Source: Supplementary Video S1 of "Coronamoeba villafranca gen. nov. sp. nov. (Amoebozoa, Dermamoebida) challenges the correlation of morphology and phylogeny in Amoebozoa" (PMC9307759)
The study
The authors isolated a small amoeba from surface plankton in the Bay of Villefranche (Mediterranean Sea), grew it as a clonal culture in 40‰ artificial seawater with wheat grains, and described it as a new genus and species, Coronamoeba villafranca (strain ZIN.2022.02). They used light and electron microscopy, gene sequences and salinity tests.

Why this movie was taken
It is the reference video record of the living, untreated amoebae. The shape and behaviour of an amoeba during steady, directed movement are key characters for classifying it. Trophic (active, non-cyst) cells are filmed on a glass surface in a temporary slide preparation by differential interference contrast microscopy. There is no stain or fluorescent marker. The file opens with a title card; the footage is a single field with several cells and smaller particles that are not labelled. Scale bar 10 µm. Frame interval and playback speed are not stated, and no clock is visible in the frames supplied.

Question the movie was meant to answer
What shape do the cells take while moving on glass, and how do their front, rear and cytoplasm behave as they advance?

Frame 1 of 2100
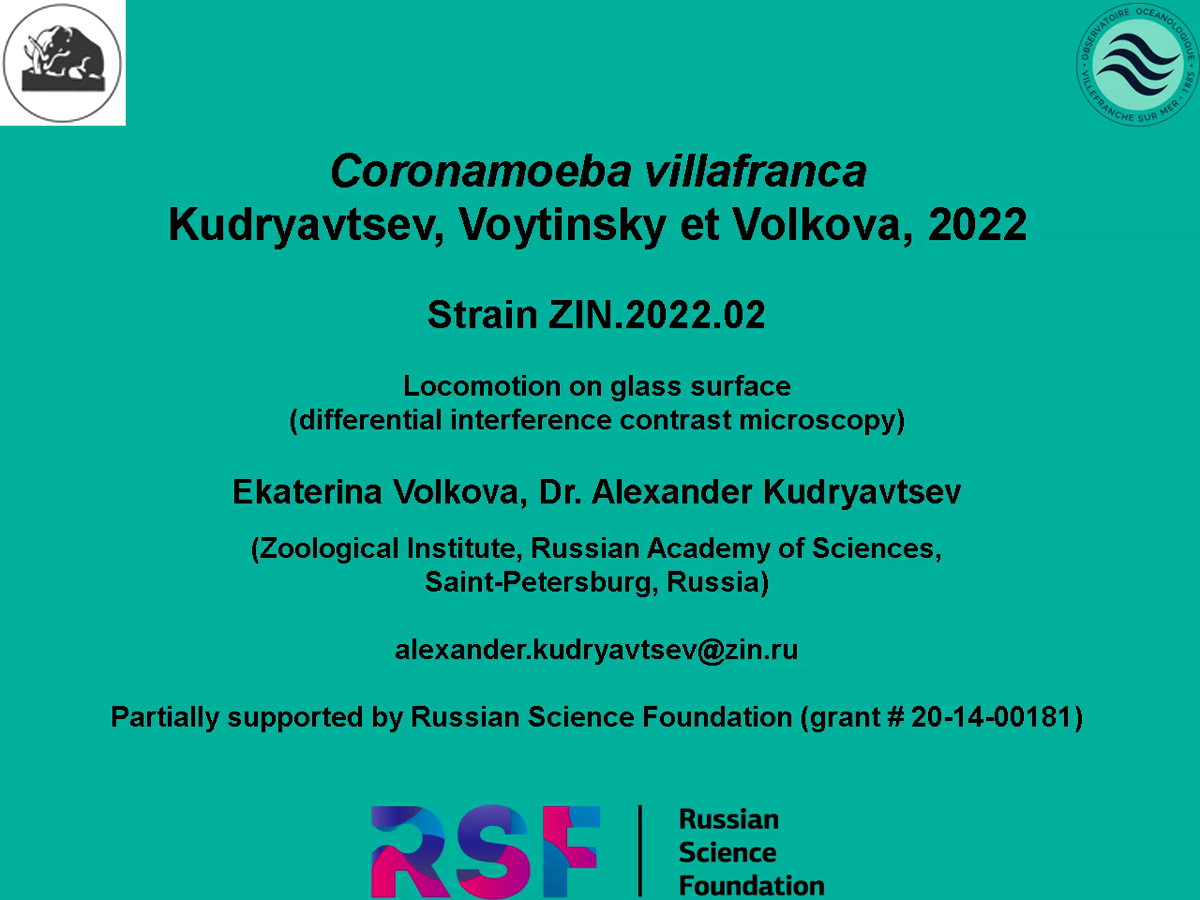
Coronamoeba villafranca is a small, free-living marine amoeba, a single cell with no fixed shape that must crawl to explore and feed. A naked amoeba of this kind usually has a clear, actin-rich outer layer (hyaloplasm) that leads the advance, and behind it a granular cytoplasm carrying the nucleus, mitochondria and food vacuoles. In well-studied amoebae, actin assembly and cytoplasmic pressure push the front forward, the underside grips the surface through temporary contacts, and actomyosin contraction pulls the rear in and drives cytoplasm forward. A surface coat lies between membrane and glass. How this species balances these processes sets its locomotive form: flattened or cylindrical, with one broad front or several projections, and with a smooth or trailing rear. The recording tests exactly that in untreated trophic cells; DIC shows cell edges and granules through refractive-index gradients, but it cannot identify actin or myosin directly.

No cell is visible yet, because this frame is a title card naming the strain, ZIN.2022.02, and promising locomotion on glass. The amoebae's shape, polarity and movement are therefore still unknown from this movie. The first live frames should show whether they are already attached and polarised.

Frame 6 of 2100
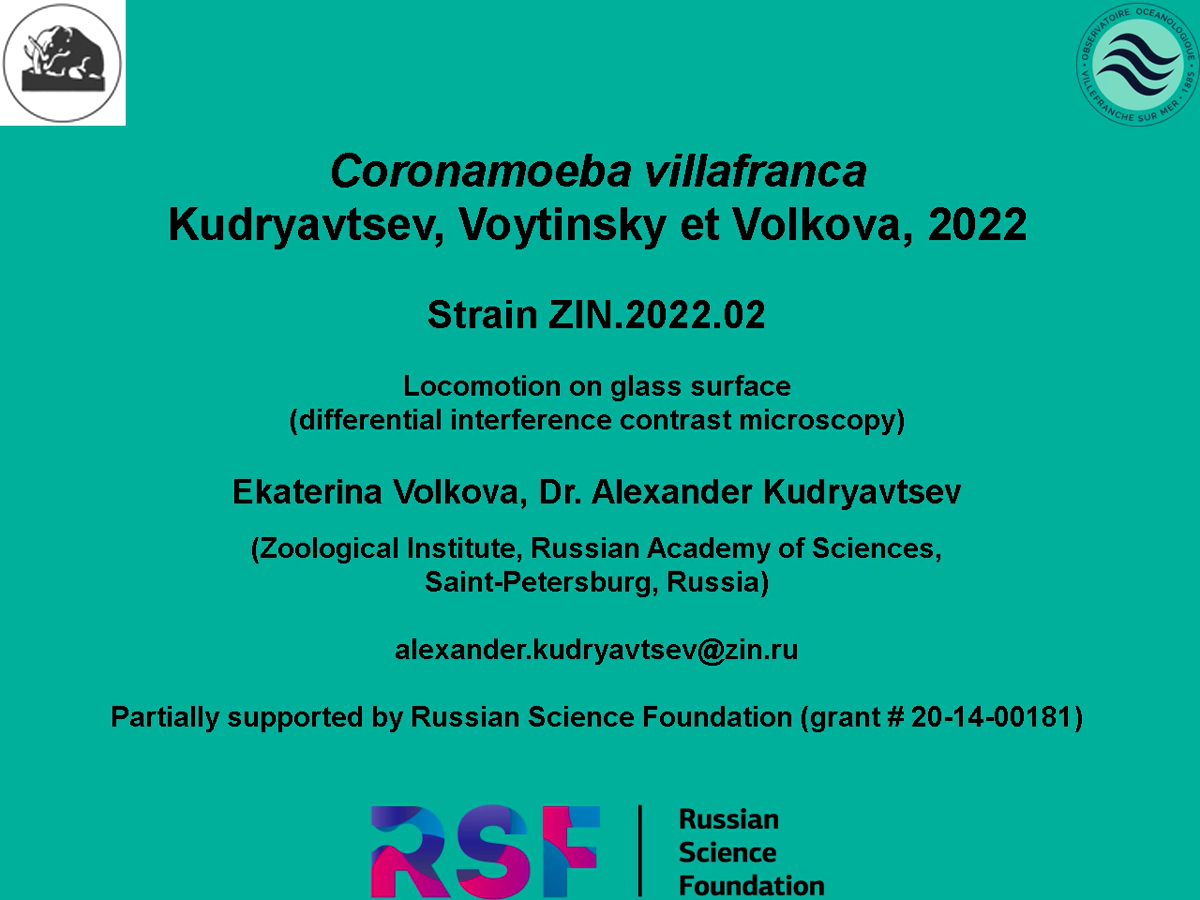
The amoebae are still out of sight: the title card simply continues, so this interval says nothing about how Coronamoeba villafranca shapes itself, grips the glass or moves. No biological time can be counted here either, because the card's duration is an editing choice and not part of the cells' behaviour.

The open questions therefore stand unchanged. When the live footage begins, the most telling signs will be whether each cell keeps one clear hyaline front with granular cytoplasm following it, which would point to stable polarity, or whether several projections compete for the lead. The rear will matter as well: in other amoebae a smoothly rounded rear suggests that adhesions release evenly, while trailing threads suggest that some contacts hold on as the cell body pulls away.

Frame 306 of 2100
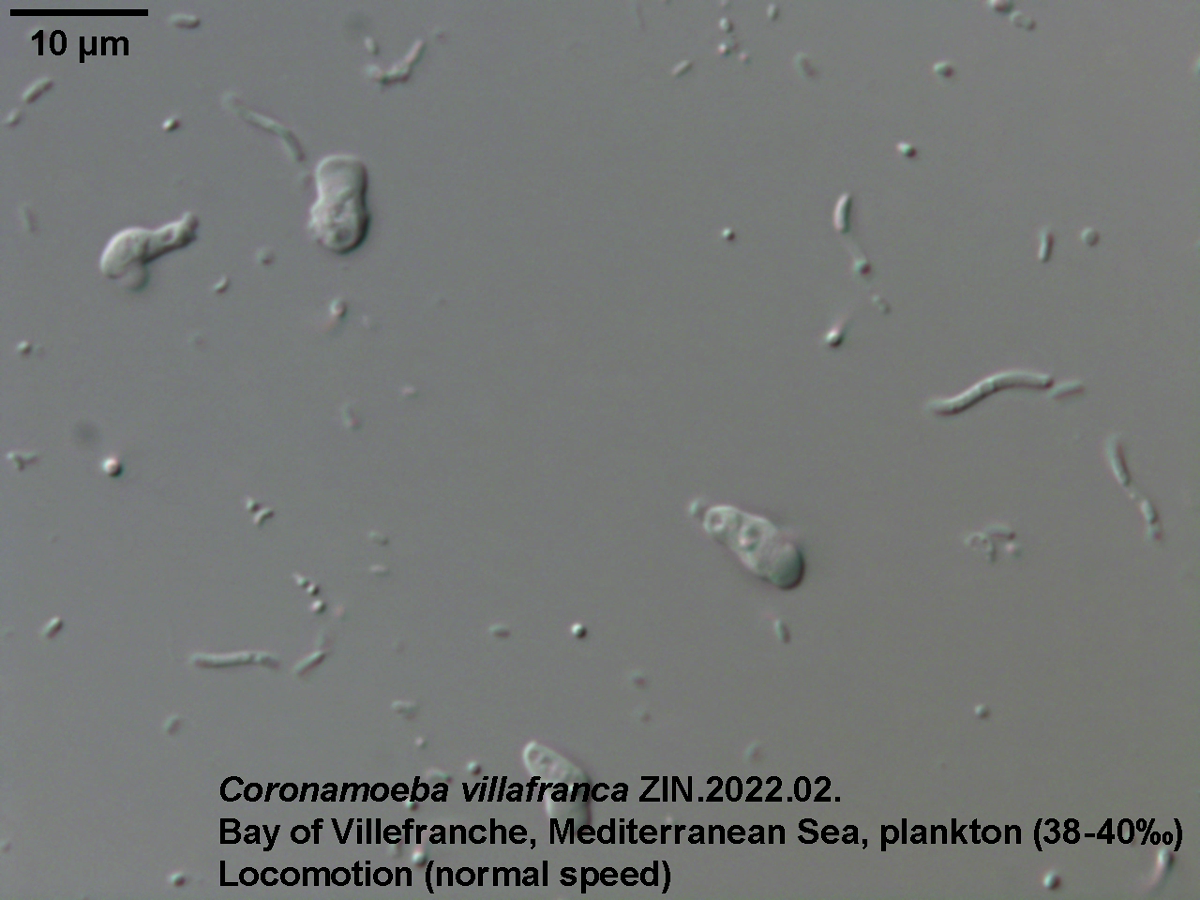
The amoebae are already polarised: each of the three clearly visible cells has a smooth, nearly granule-free end and an opposite end holding the granules and rounded inclusions. They are only about 7–10 µm long, no longer than the largest bacterial filaments around them; the bacteria are probably food. In the central cell a blunt clear cap sits opposite a narrowing end packed with round bodies (probably nucleus and food vacuoles). The clear end is probably the actin-rich front that excludes organelles, and the narrow end the contracting rear, but a single live view cannot prove direction.

The clear ends point different ways, so no shared cue seems to steer them. The leftmost amoeba has a rounded main lobe, a fainter side lobe and a thin, knobbly tail, perhaps because it is turning while its rear still clings to the glass.

The caption says normal speed, so shape changes from here can be read as real-time behaviour.

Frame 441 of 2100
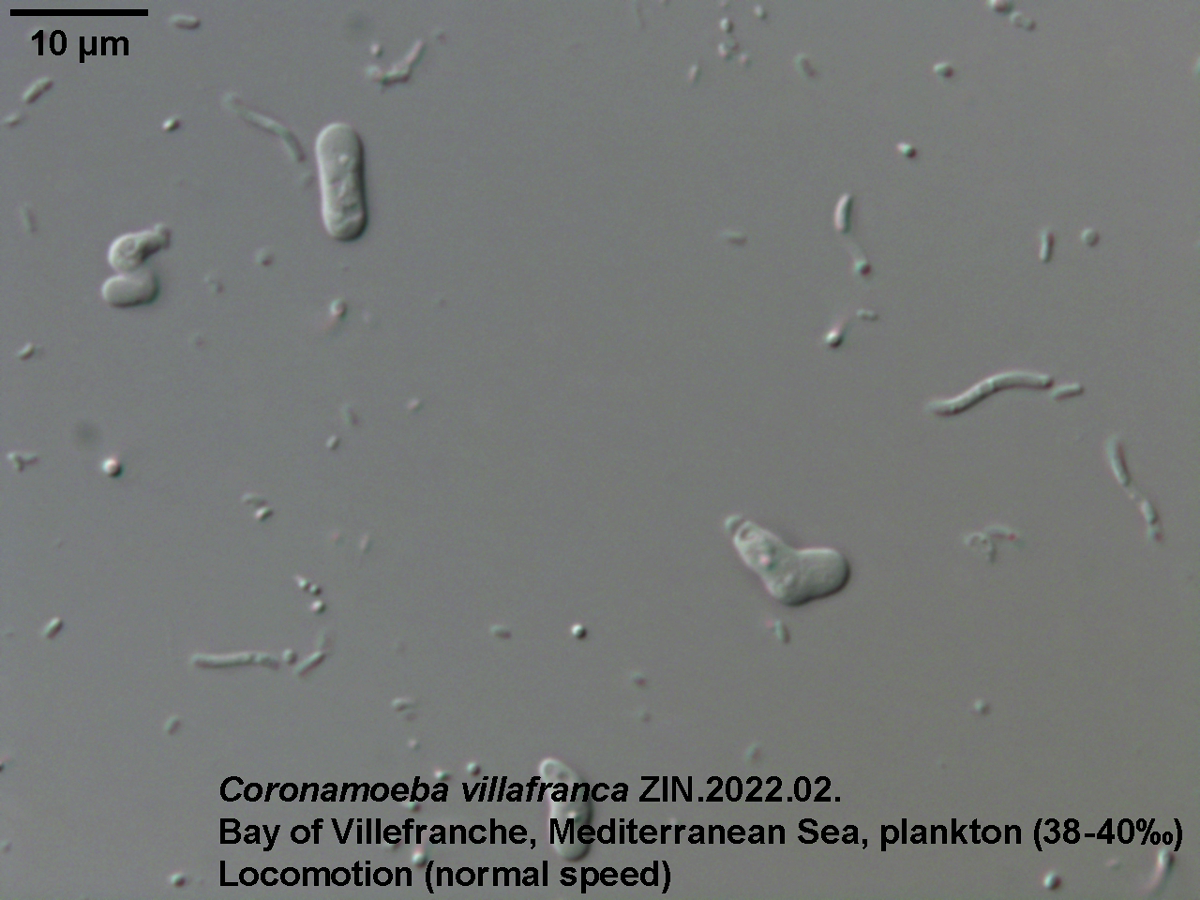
The amoebae are crawling clear end first, which settles the direction left open earlier: the hyaline end leads, and the narrower end with the granules and vacuoles is drawn after it. The central cell steers by re-forming its front. It pushes a narrow clear lobe to one side, widens it, then bulges from the opposite flank, so the body bends into an elbow while the knobbed rear follows by nearly 3 µm. Probably actin assembly or cortical weakening shifts along the front, and pressure from the contracting rear fills whichever part yields.

The leftmost cell turns more sharply. Its faint side lobe has become the new front, the old lobe has lost ground, and the tail has shortened. The waist between front and granular body probably marks this transfer, though one cell cannot yet rule out another cause.

The upper cell goes straight: its front gains about 2 µm and its rear about 1 µm, so its squat body stretches into a smooth rod, suggesting that protrusion briefly outpaces retraction.

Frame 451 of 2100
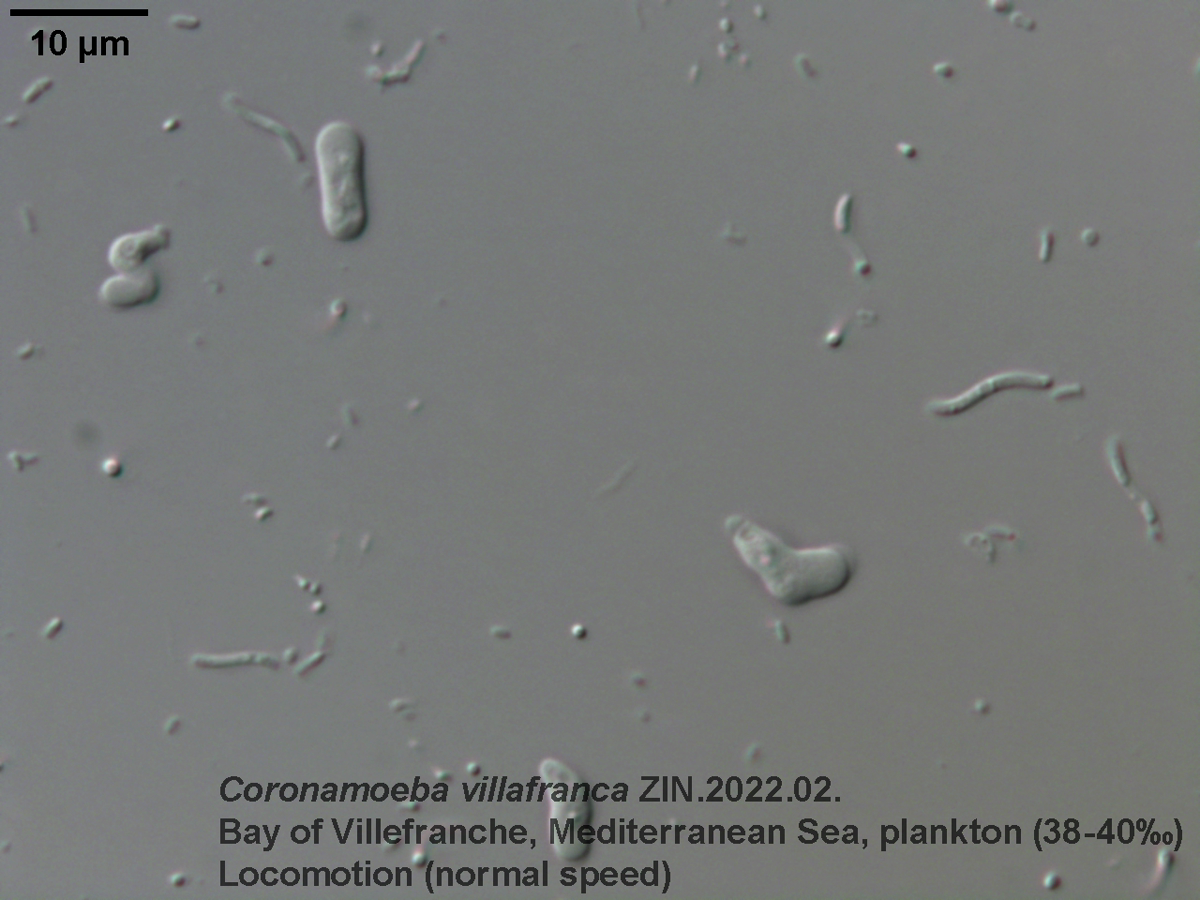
The amoebae cannot be judged still here, because the footage itself hardly refreshes: from just before frame 441 to about 447 even the drifting bacteria and the background are held almost unchanged while the caption starts to fade. The central cell's clear front, its elbow and its knobbed rear, and the leftmost cell's waist, all sit where they were, but this says nothing about how fast they crawl or whether front and rear move together.

What the interval does support is limited. The shapes reached before it are unchanged when the picture begins to update again, and one new object appears: a faint rod behind the central cell's tail, seen only as the refresh resumes. Whether it swims or drifts cannot be told from one sighting. The amoebae's lack of motion beside it is no evidence for attachment, because nothing else could move in the picture either.

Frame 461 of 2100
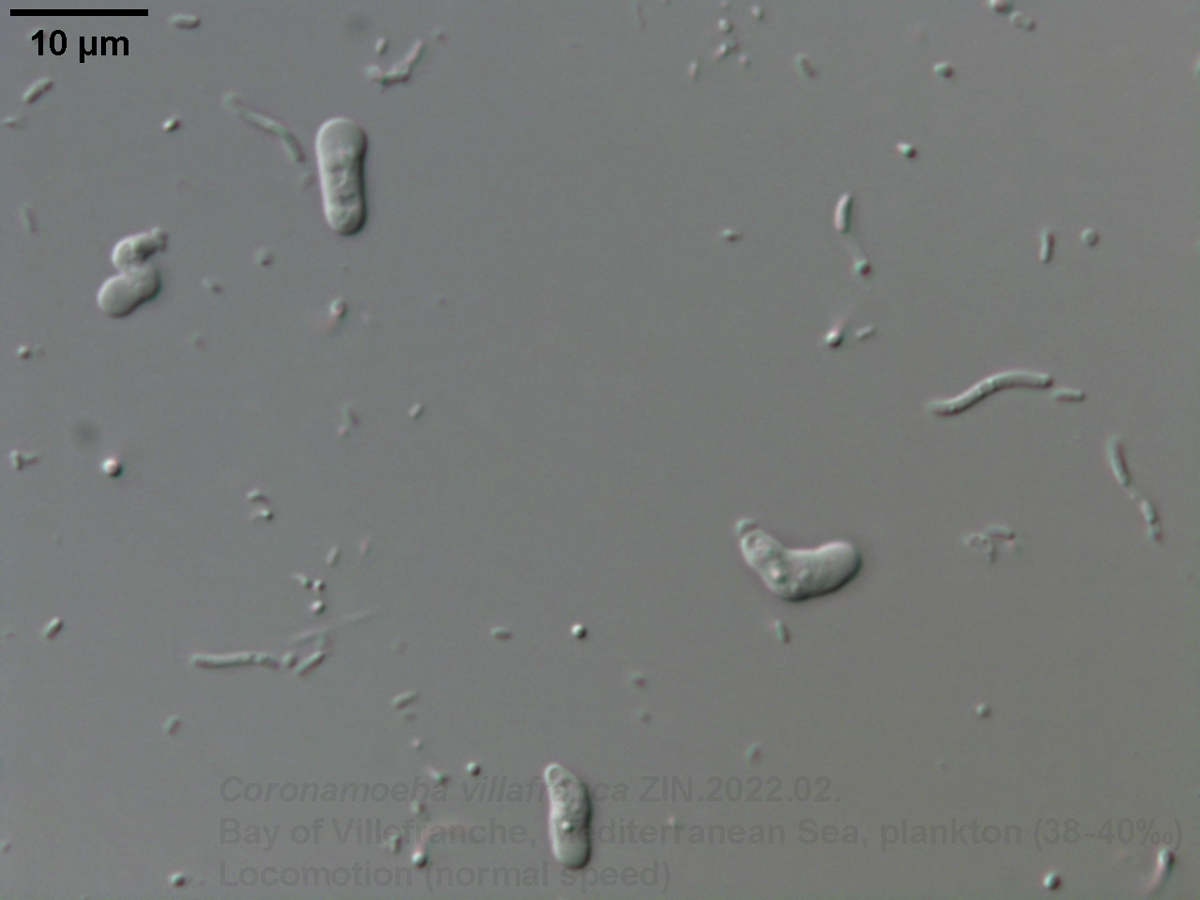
The amoebae are advancing at both ends, so the rear is keeping pace with the front. In the central cell, the clear front stands about 0.8 µm and the knobbed rear about 0.7 µm further on; its sharp elbow relaxes into a crescent as the granular body is drawn into the new heading. Most of this appears in one jump shared by all the cells as the held picture catches up, so it represents movement since before frame 441 and not a sudden coordinated pulse. Once the picture refreshes normally, front and rear creep together by only about 0.2 µm in eight frames. The leftmost cell has pushed its clear lobe further outward, while the waist persists.

A fourth amoeba, now legible as the caption fades, shows the same polarity: a smooth broad clear end and a narrow end with round inclusions. Its direction follows the others if the clear end leads here too.

The faint rod travels about 20 µm along a smooth path, so it is probably a swimming bacterium, not one carried by Brownian motion.

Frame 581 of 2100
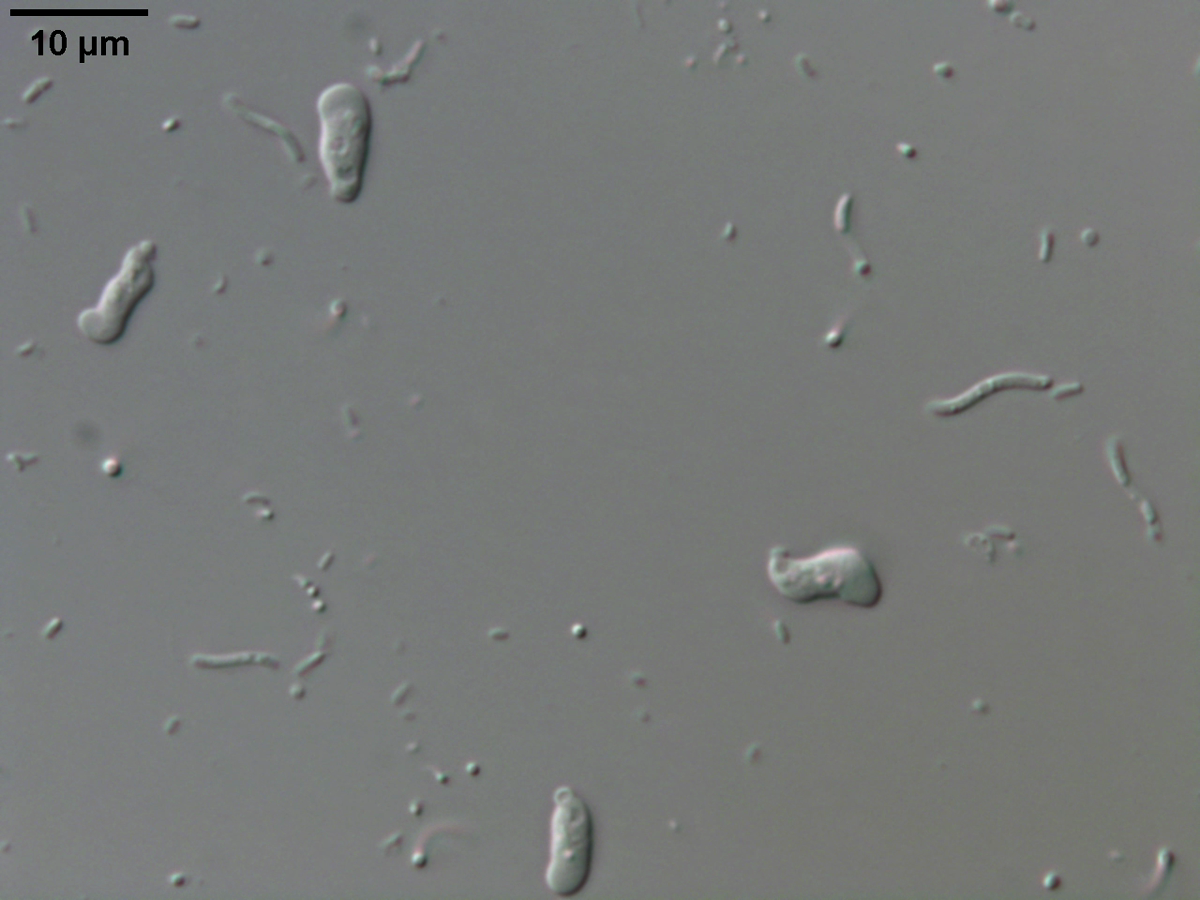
The amoebae keep crawling by coupling a clear, renewing front to a retracting rear, and they turn by placing new front growth off-axis. The central cell first draws in its bent rear, then pushes a clear lobe from one front corner. Its knobbed rear travels about 3 µm. The lobe's sharp boundary with the body could mean that the cortex yielded locally, or simply that this part is thinner.

The leftmost cell loses its waist as its granular body moves in behind the new front, supporting the earlier transfer reading. It becomes a rod, then bulges sideways at the front.

The upper and lower cells go straight, each moving both ends about 2 µm. The upper cell broadens in front and tapers behind. The lower cell carries a ring-like vacuole, a little over 1 µm across, at its extreme rear; as the body narrows around it the vacuole comes to sit in a small rounded knob. So this knob is not only membrane and cortex left by contraction but also a place where a vacuole collects. No long trailing threads are visible, so any rear contacts seem to release readily.

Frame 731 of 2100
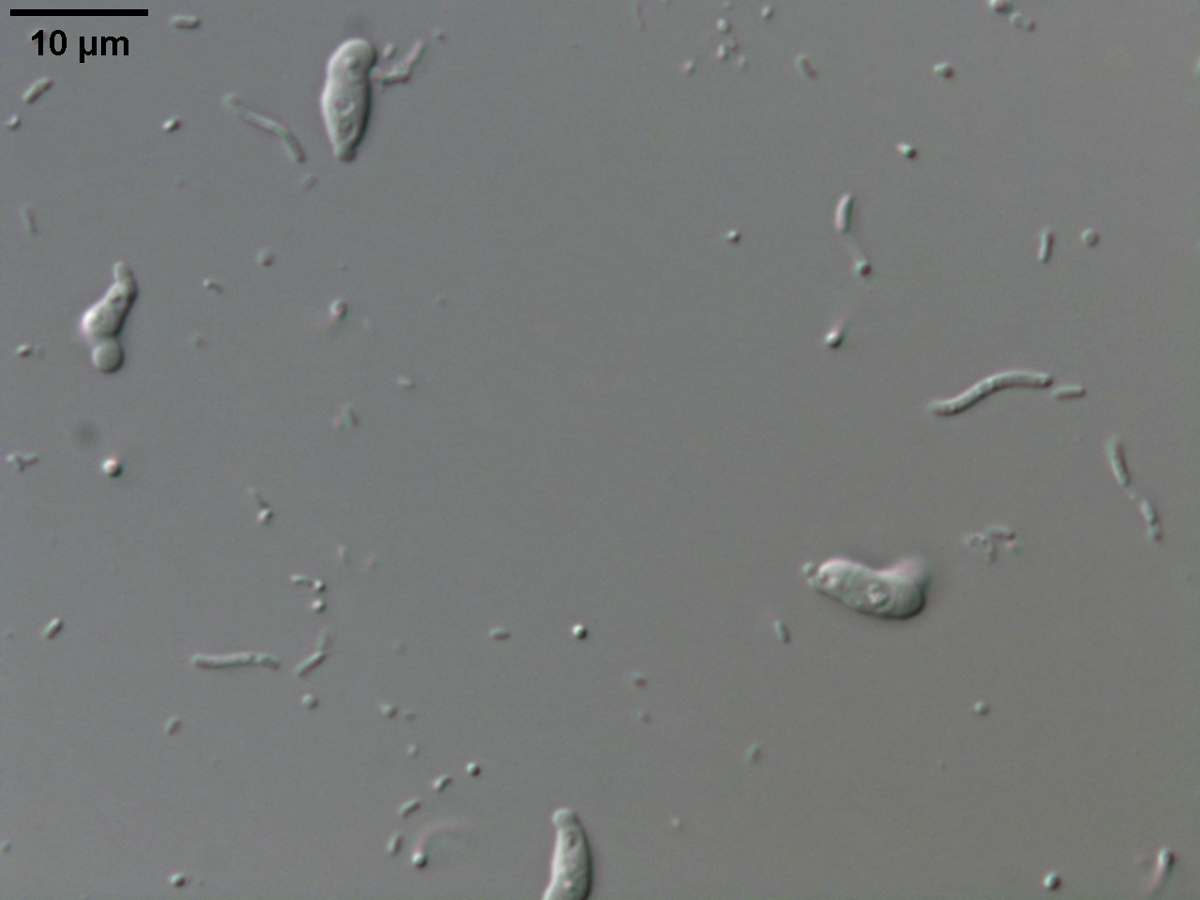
The amoebae advance by pushing out clear, bleb-like lobes one after another and then filling them with granular cytoplasm. The central cell shows a full cycle. Its corner lobe swells into a rounded cap, sharply bounded from the body, and swings into line with the axis. The boundary then fades as granules and a large rounded inclusion move up behind it, before a new lobe rises from the opposite flank, blurred and so probably lifted off the glass. This favours local cortical yielding over mere thinness: in other cells a bleb forms when membrane comes away from the cortex, swells under pressure and then builds a new cortex as the old one is degraded (PMC12699424). The front gains about 3.5 µm and the rear 2.5 µm.

The leftmost cell abandons its side bulge for a nearly spherical clear lobe on a narrow neck, turning again. The upper cell moves both ends about 3 µm, its new cap brushing bacteria without visible engulfment.

In the lower cell, the ring-like vacuole in the rear knob vanishes within four frames (685–689), well under a second at the stated speed, and does not return. The knob itself stays, for a while broader and evenly clear. So abrupt a loss suggests that the vacuole emptied to the outside at the rear, either egesting waste or expelling water; no released material is visible to decide.

